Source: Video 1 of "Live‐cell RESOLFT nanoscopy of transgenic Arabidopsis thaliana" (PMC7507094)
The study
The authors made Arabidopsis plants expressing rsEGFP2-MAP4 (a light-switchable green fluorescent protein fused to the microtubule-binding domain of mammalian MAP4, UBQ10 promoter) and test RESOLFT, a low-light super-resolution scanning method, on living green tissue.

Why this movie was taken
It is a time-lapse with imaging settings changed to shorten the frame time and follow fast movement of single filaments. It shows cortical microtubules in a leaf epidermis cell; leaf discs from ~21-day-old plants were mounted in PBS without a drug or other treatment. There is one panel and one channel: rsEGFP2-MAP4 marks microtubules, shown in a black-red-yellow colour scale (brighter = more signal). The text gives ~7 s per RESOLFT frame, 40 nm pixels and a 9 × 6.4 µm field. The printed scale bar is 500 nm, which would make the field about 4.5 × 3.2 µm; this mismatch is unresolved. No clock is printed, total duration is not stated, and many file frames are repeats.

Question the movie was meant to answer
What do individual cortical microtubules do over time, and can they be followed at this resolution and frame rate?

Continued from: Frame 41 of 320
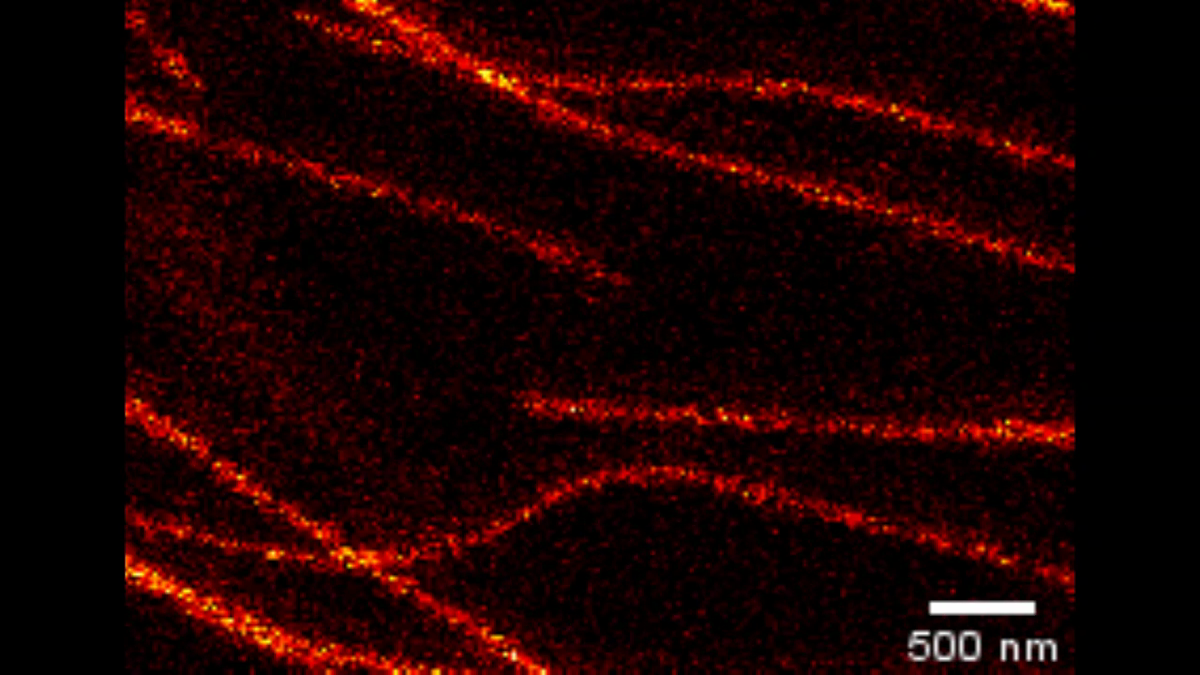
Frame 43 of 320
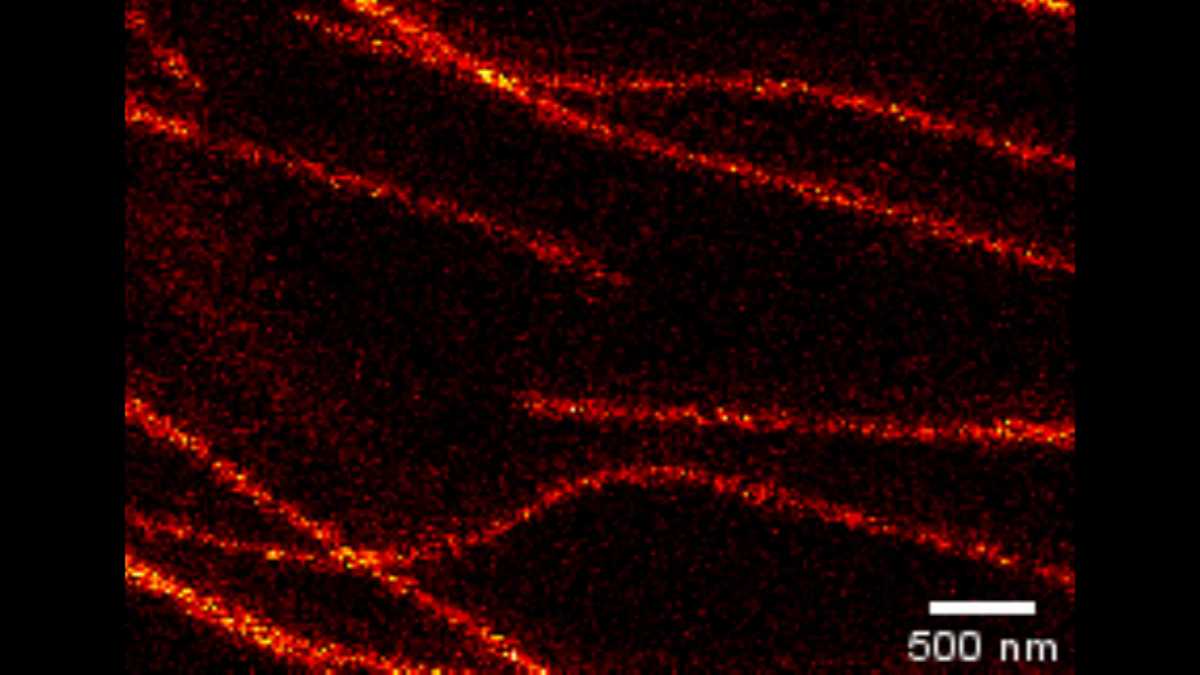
The microtubules show no new behaviour here: the rsEGFP2-MAP4 grain is unchanged along every filament and in the haze, so this is almost certainly the same scan held on screen. The short segment's slower last step therefore cannot yet be called the start of a pause, and the upper filament's frayed end gains no support as a lasting structure.

Having missed the bow, the short segment now has a different possible encounter ahead. On its present line, its plus end would approach the neighbour that the lower filament crosses near the far edge of the field, about 1.9 µm away by the printed bar (twice that by the stated field size) and at roughly 30°. At its recent pace, that is about four to six new scans away. In other plant epidermal cells, an angle this shallow favours zippering, provided both filaments lie close enough to the membrane to touch.

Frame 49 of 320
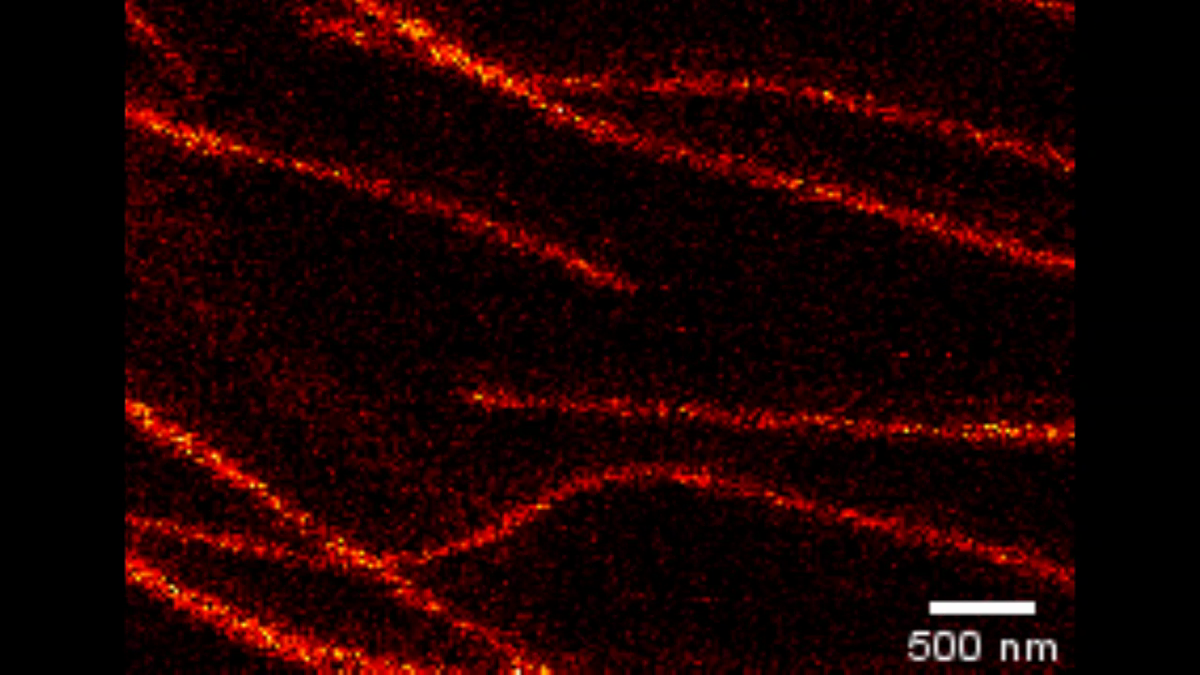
The short segment's plus end is still growing. It gained about 0.30 µm by the printed bar (twice that by the stated field size), after steps of roughly 0.45 and 0.33 µm. The pace is below its earlier peak, but this last difference is too small to call an approach to a pause: tubulin addition varies from step to step, and a tip tilting out of focus could look the same. My estimate of four to six scans to the possible encounter still fits.

The lower long microtubule has nearly settled: its crest and older half hold across this new scan, with only a small shift at the crossover. A persistent curve in a stiff filament suggests that contacts with the membrane or neighbour now hold more of it. The overlap has not lengthened, so zippering remains unsupported, and no severing gap shows. The haze persists without moving the span much, which weakens my flow explanation.

The upper filament's end is tapered again and almost stationary, consistent with transient wobble. Farthest from that end, near the field edge, the same filament has become brighter, so more than one polymer may lie there.

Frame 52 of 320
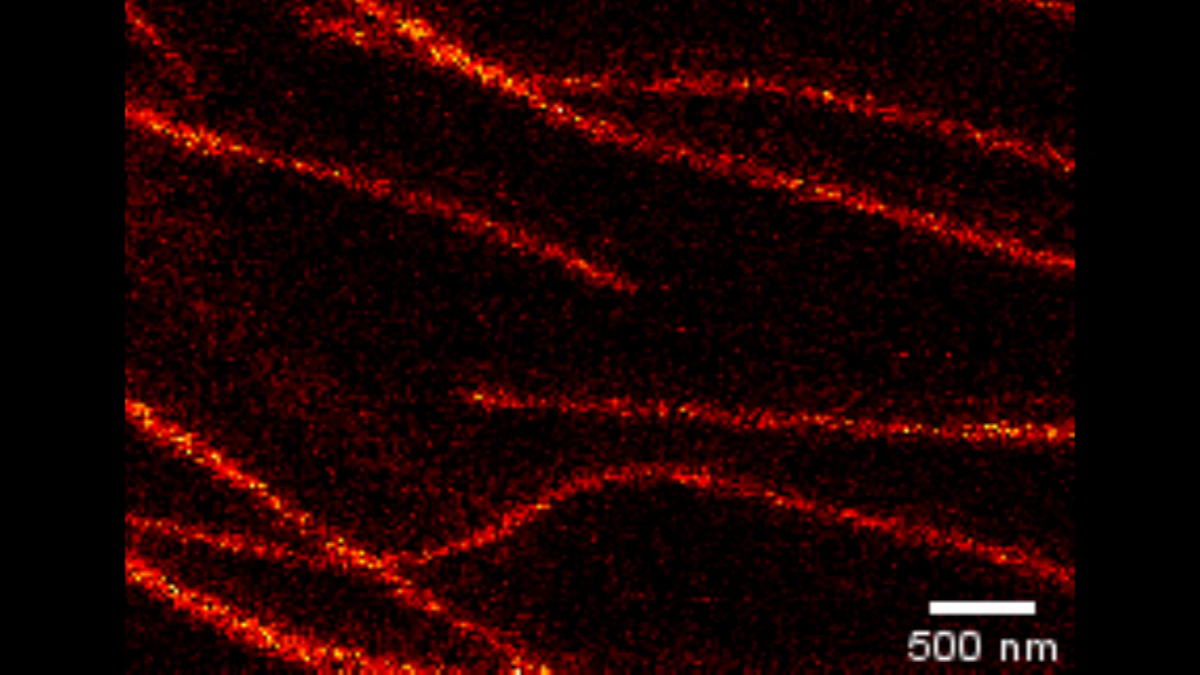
The microtubules show no new behaviour here: the rsEGFP2-MAP4 grain is unchanged along every filament and in the haze, so this is almost certainly the same scan held on screen. The short segment's plus end therefore cannot be called paused, and the lower filament's curve gains no further evidence of being pinned.

If one ~7 s scan separates the views, the short segment's last measured step amounts to about 2.6 µm/min by the printed bar, or about 5 by the stated field size. Both are plausible for a growing plant plus end, so falling below its earlier pace does not imply that the end is failing. The next new scan can help separate the possibilities: a similar or larger step would favour ordinary growth variation, little advance would fit a pause, and a retreat of the tip along its own track would point to catastrophe, the switch to shrinkage after the stabilising GTP-tubulin cap is lost.

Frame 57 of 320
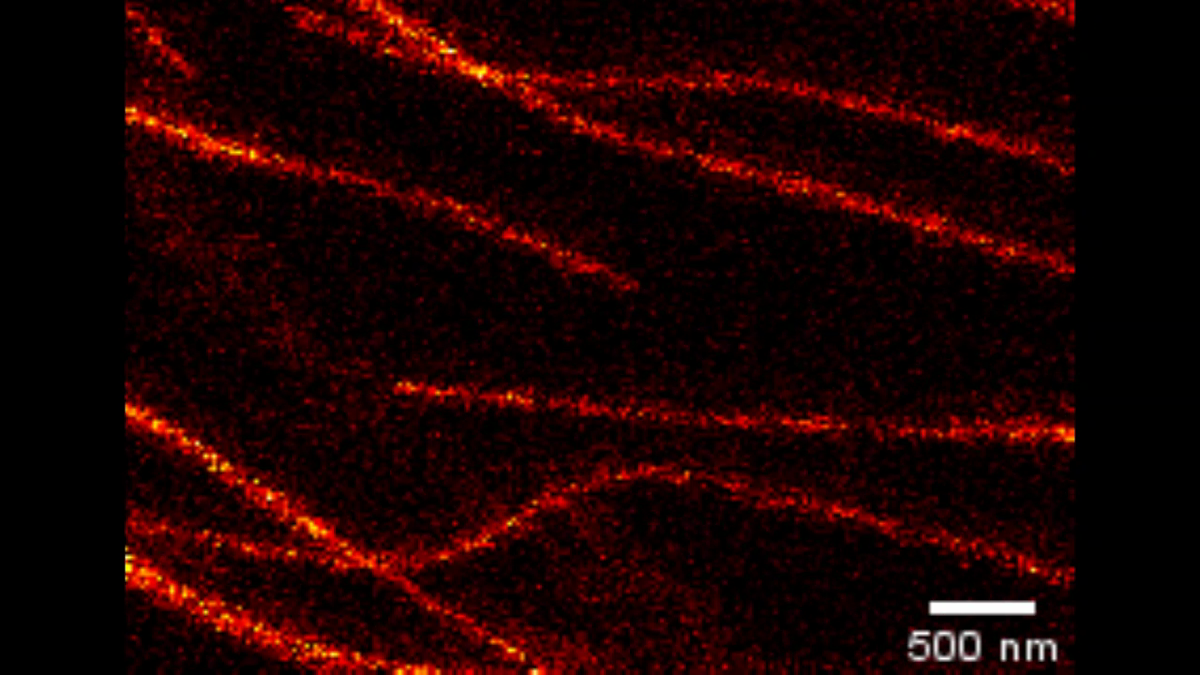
The short segment's plus end keeps growing steadily. It gained about 0.33 µm by the printed bar (twice that by the stated field size), close to the 0.30 before, while keeping its line. By the test I set, this favours ordinary variation in tubulin addition over an approaching pause. Its present course would meet the neighbour just outside the field, about 1.7 µm ahead by the bar, so my earlier prediction of an encounter inside the field now looks wrong.

A second microtubule is probably growing along the upper filament. Its stretch nearest the field edge carries about twice the former rsEGFP2-MAP4 signal, and the front of that brighter stretch has moved ~0.4 µm over the last two new scans toward the filament's free end, which itself stays put.

The lower filament's bow holds almost still, strengthening the idea that it is pinned, with no longer overlap or severing gap. The haze has thinned in its old place while another patch appeared beneath the bow.

Near the top, the splaying strands now separate about 0.2 µm further back and look almost X-shaped. A movable junction fits shallowly crossing or partly bundled microtubules better than a fixed branch site.

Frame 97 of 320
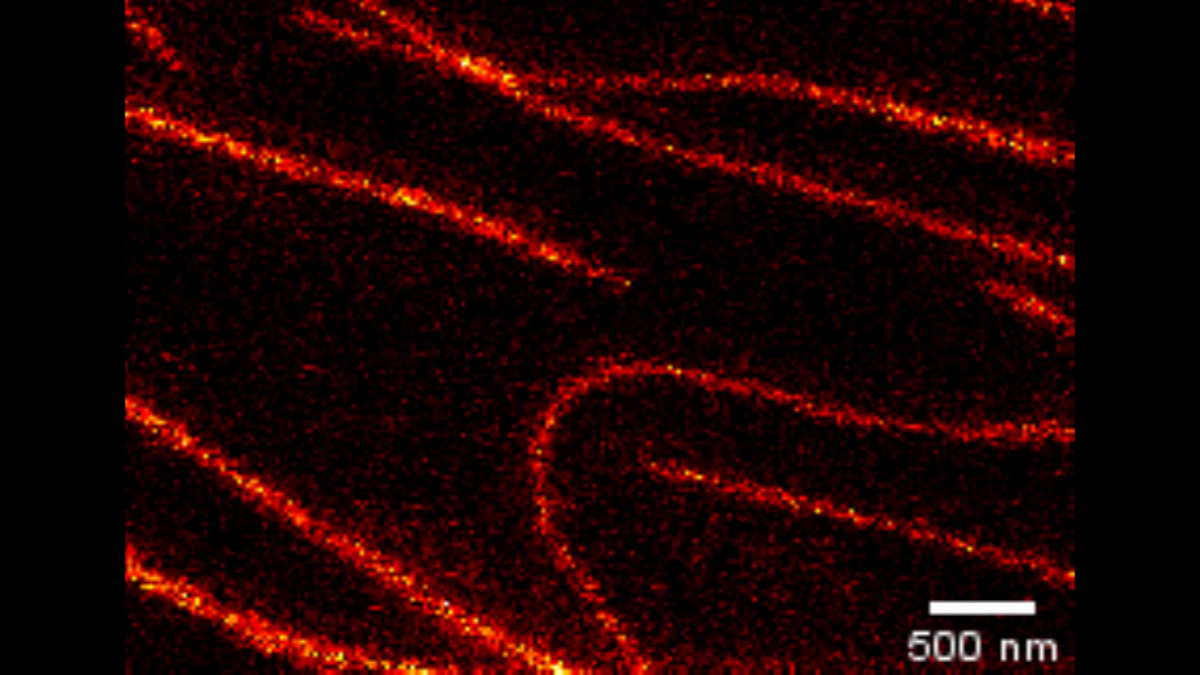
The lower long microtubule has abruptly lost its leading stretch, most likely by catastrophe and rapid plus-end shrinkage. After holding its bow for several scans, it lost at least 2.6 µm by the printed bar (twice that by the stated field size) in a single step, leaving an end near the old crest. That is about 22 µm/min by the bar, close to the 18.7 ± 3.1 µm/min measured in other Arabidopsis epidermal cells (PMC5443160). Katanin cutting at a new crossover could have contributed, but the detached leading piece would also have had to vanish. Pinning the bow evidently did not protect the polymer.

That crossover formed when the short segment's growing end swung sideways, crossed the bow and neighbour steeply, then left the field. My predicted shallow encounter was therefore wrong. Its tight hook suggests an external force, perhaps streaming, and shifted off the neighbour as the bow disappeared.

Second microtubules are probably growing along older ones. On the upper filament, the front of doubled signal advanced ~0.3 µm per scan and has nearly reached the still end. On the curved upper strand, a similar front runs the opposite way, in the direction of the lower growing ends, and a free filament end has entered from the same side. The array therefore has mixed polarity. The crossing neighbour also brightened.

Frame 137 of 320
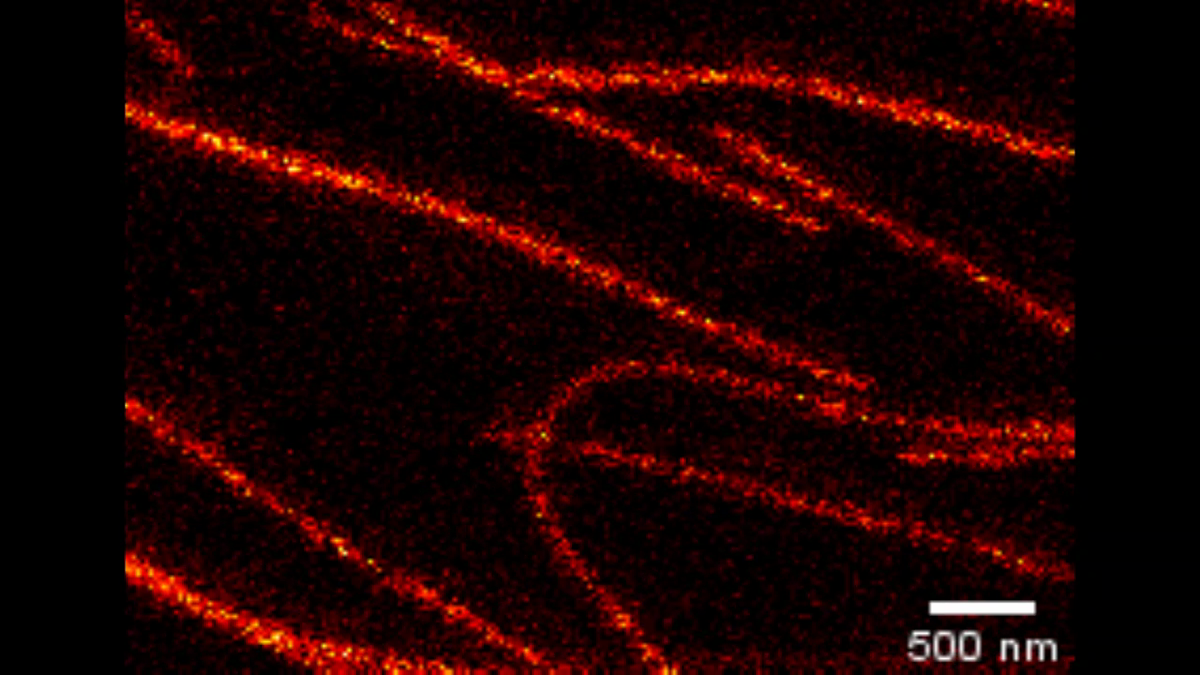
A new plus end has grown out past the upper filament's still end, and several other microtubules are switching state. The bright front travelling along the upper filament reached that end, then a filament of single-strength signal continued ~1.25 µm beyond it by the printed bar (twice that by the stated field size), mostly at ~0.3 µm per scan. The drop in rsEGFP2-MAP4 signal stayed at the old end. The growth therefore most likely belongs to a second microtubule using the first as a track. The old end has not moved and may be a paused plus end or a stabilised minus end; in plants, SPIRAL2 limits minus-end dynamics (PMC10756542).

The straighter splayed strand shrank back, losing ~1.6 µm in one scan, then was rescued and regrew ~0.3 µm per scan. The lower filament was also rescued after a small further loss, and its faint tip now crosses the hooked microtubule. Rescue fits dynamic instability; MAP4 may promote it. The crossing neighbour kept its path but lost its extra signal, ~1.4 µm in one scan and the rest by the next, as if only a second microtubule on it had shrunk.

The newly entered filament grew past the regrowing strand, with ~0.2 µm between them. Brightening has spread further along the curved strand, supporting a second microtubule there. The new upper plus end nears the hook at a shallow angle.

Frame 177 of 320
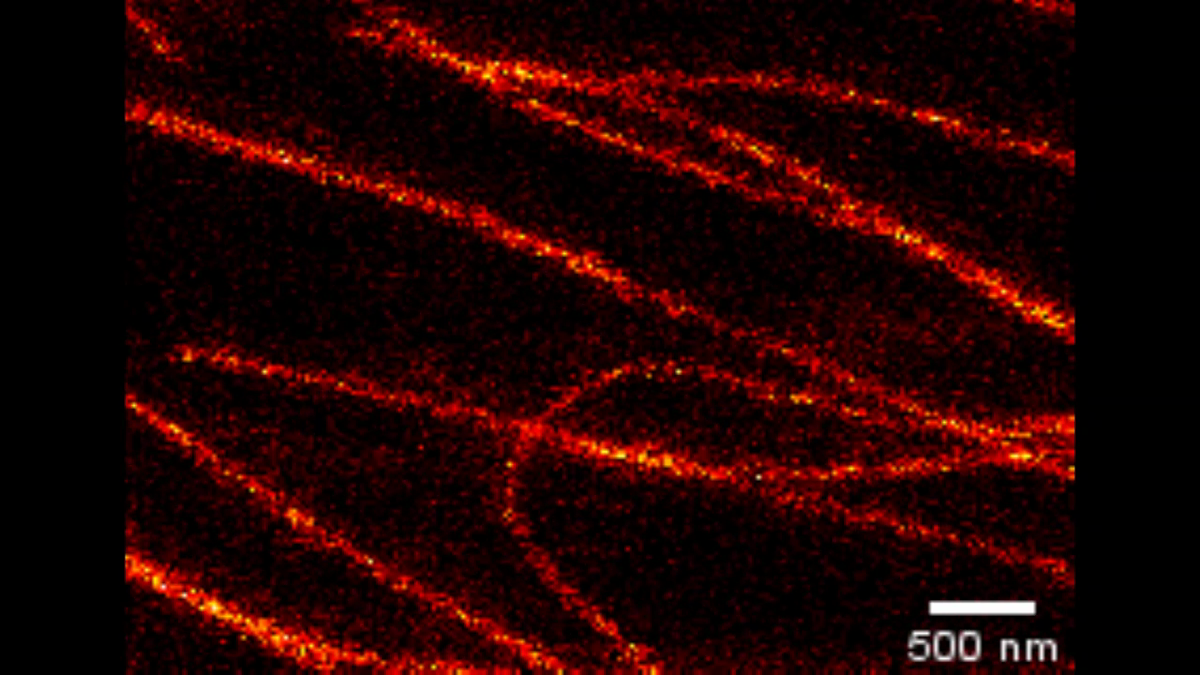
The array is now building bundles by two routes, both with rsEGFP2-MAP4 signal rising where filaments coincide. A microtubule that entered beside the hook's far arm grew toward the lower filament, met it at roughly 20°, then bent alongside and extended to the hook. This looks like zippering, and since both plus ends advance the same way, the pair is probably parallel.

Above, the regrowing strand and the filament growing the opposite way have closed their ~0.2 µm gap over the stretch nearest the field edge, though they remain separate farther back. They joined near the regrowing tip, then the junction moved backward. This pair is probably antiparallel, an arrangement MAP65-1 favours in other work, though MAP4 could contribute.

The curved strand did the reverse. Having become bright along its length, it lost about half its signal over ~2.7 µm by the printed bar (twice that by the stated field size) in the latest scan, while its path stayed. A second microtubule on it probably underwent catastrophe, leaving the older one.

The rescued lower filament grew ~1.5 µm, about 0.3 µm per scan, crossing the hook without visible severing. The upper plus end reached the hook's far arm and apparently crossed out of the field rather than staying bundled.

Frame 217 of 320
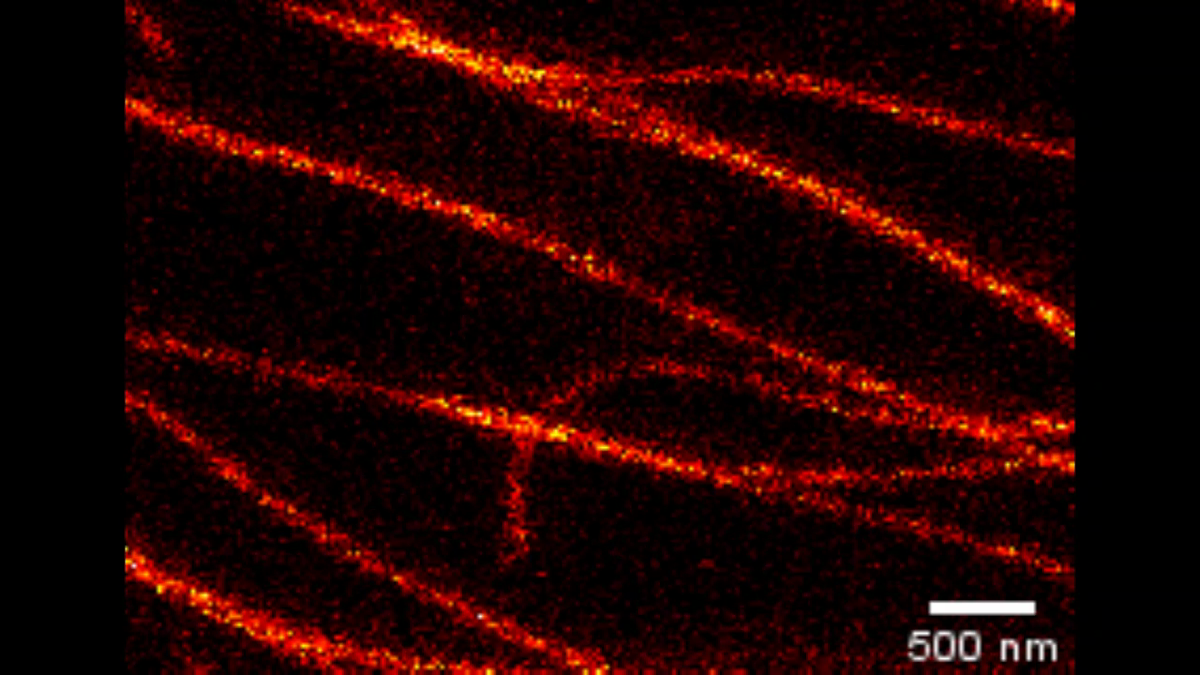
The upper antiparallel pair has zipped almost completely closed, while the hooked microtubule has begun losing its leading end. Above, the two strands came together step by step: their junction moved back ~1.4 µm by the printed bar (twice that by the stated field size), about 0.3 µm per scan, and rsEGFP2-MAP4 signal rose where they merged. Existing polymer drew sideways here, so crosslinking by MAP65, perhaps aided by MAP4, is more likely than new growth.

The hook held its shape for most of the interval, then lost at least 0.8 µm by the bar in the last step. This fits catastrophe at its plus end. Severing is possible, but the detached piece would also have had to disappear. The remaining stub swung and straightened slightly, suggesting that contacts farther along had helped hold its bend.

The lower filament grew out of the field. Brightening along it spread ~0.5 µm past the hook, as expected if its zippered partner kept growing through the crossover.

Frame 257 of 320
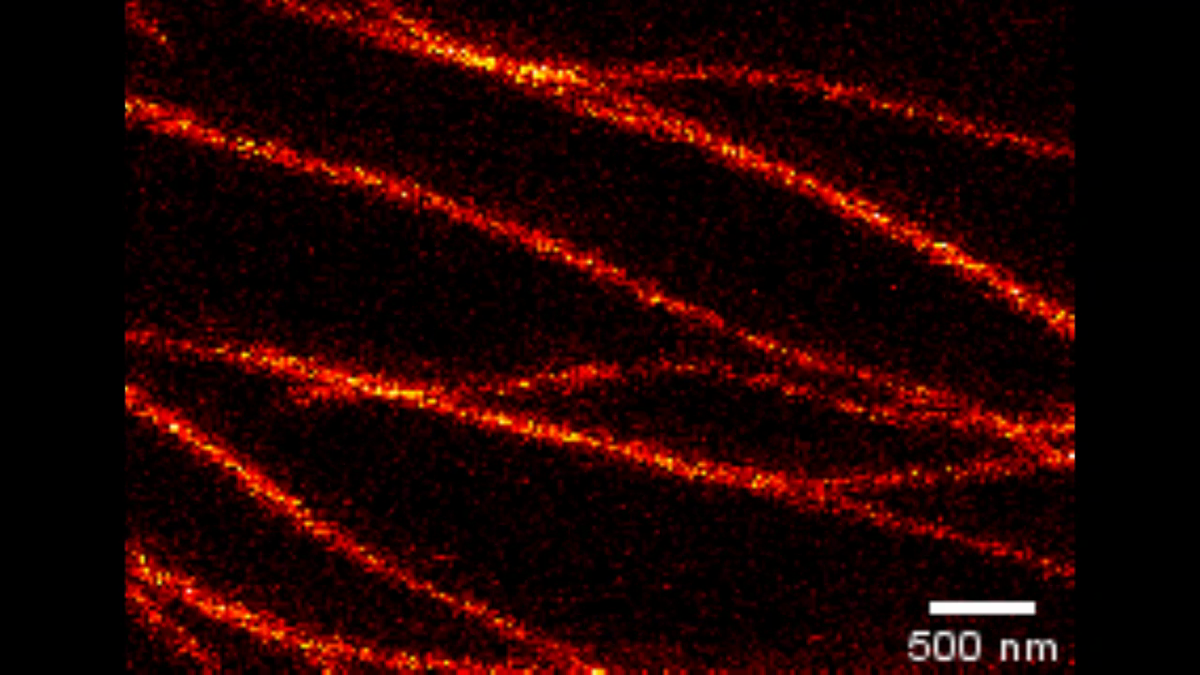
The hooked microtubule has relaxed, and its end was probably rescued. Its steep leg vanished first, another ~0.6 µm by the printed bar (twice that by the stated field size), bringing the end back to the lower filament. Over the next scans the tight bend opened, supporting the idea that contacts along the lost leg had held it. The relaxed filament now meets its neighbour at roughly 20° and overlaps it, and a faint end emerges beyond. If that end belongs to it, regrowth was ~1.1 µm, close to the earlier ~0.3 µm per scan. It could instead be the zippered partner's tip splaying away.

That bundle is extending at both ends: brightening spread ~1 µm forward, though the relaxed filament may contribute, and its rear junction closed ~0.3 µm, which suggests lateral crosslinking, perhaps by MAP65 or aided by MAP4.

The next filament below has begun to brighten again from the field edge, its front advancing ~0.3 µm per scan over several scans, probably another second microtubule growing along it.

The upper bundle persists with little further closure. Another microtubule has appeared beside the lowest filament; growth inward and branching both remain possible.

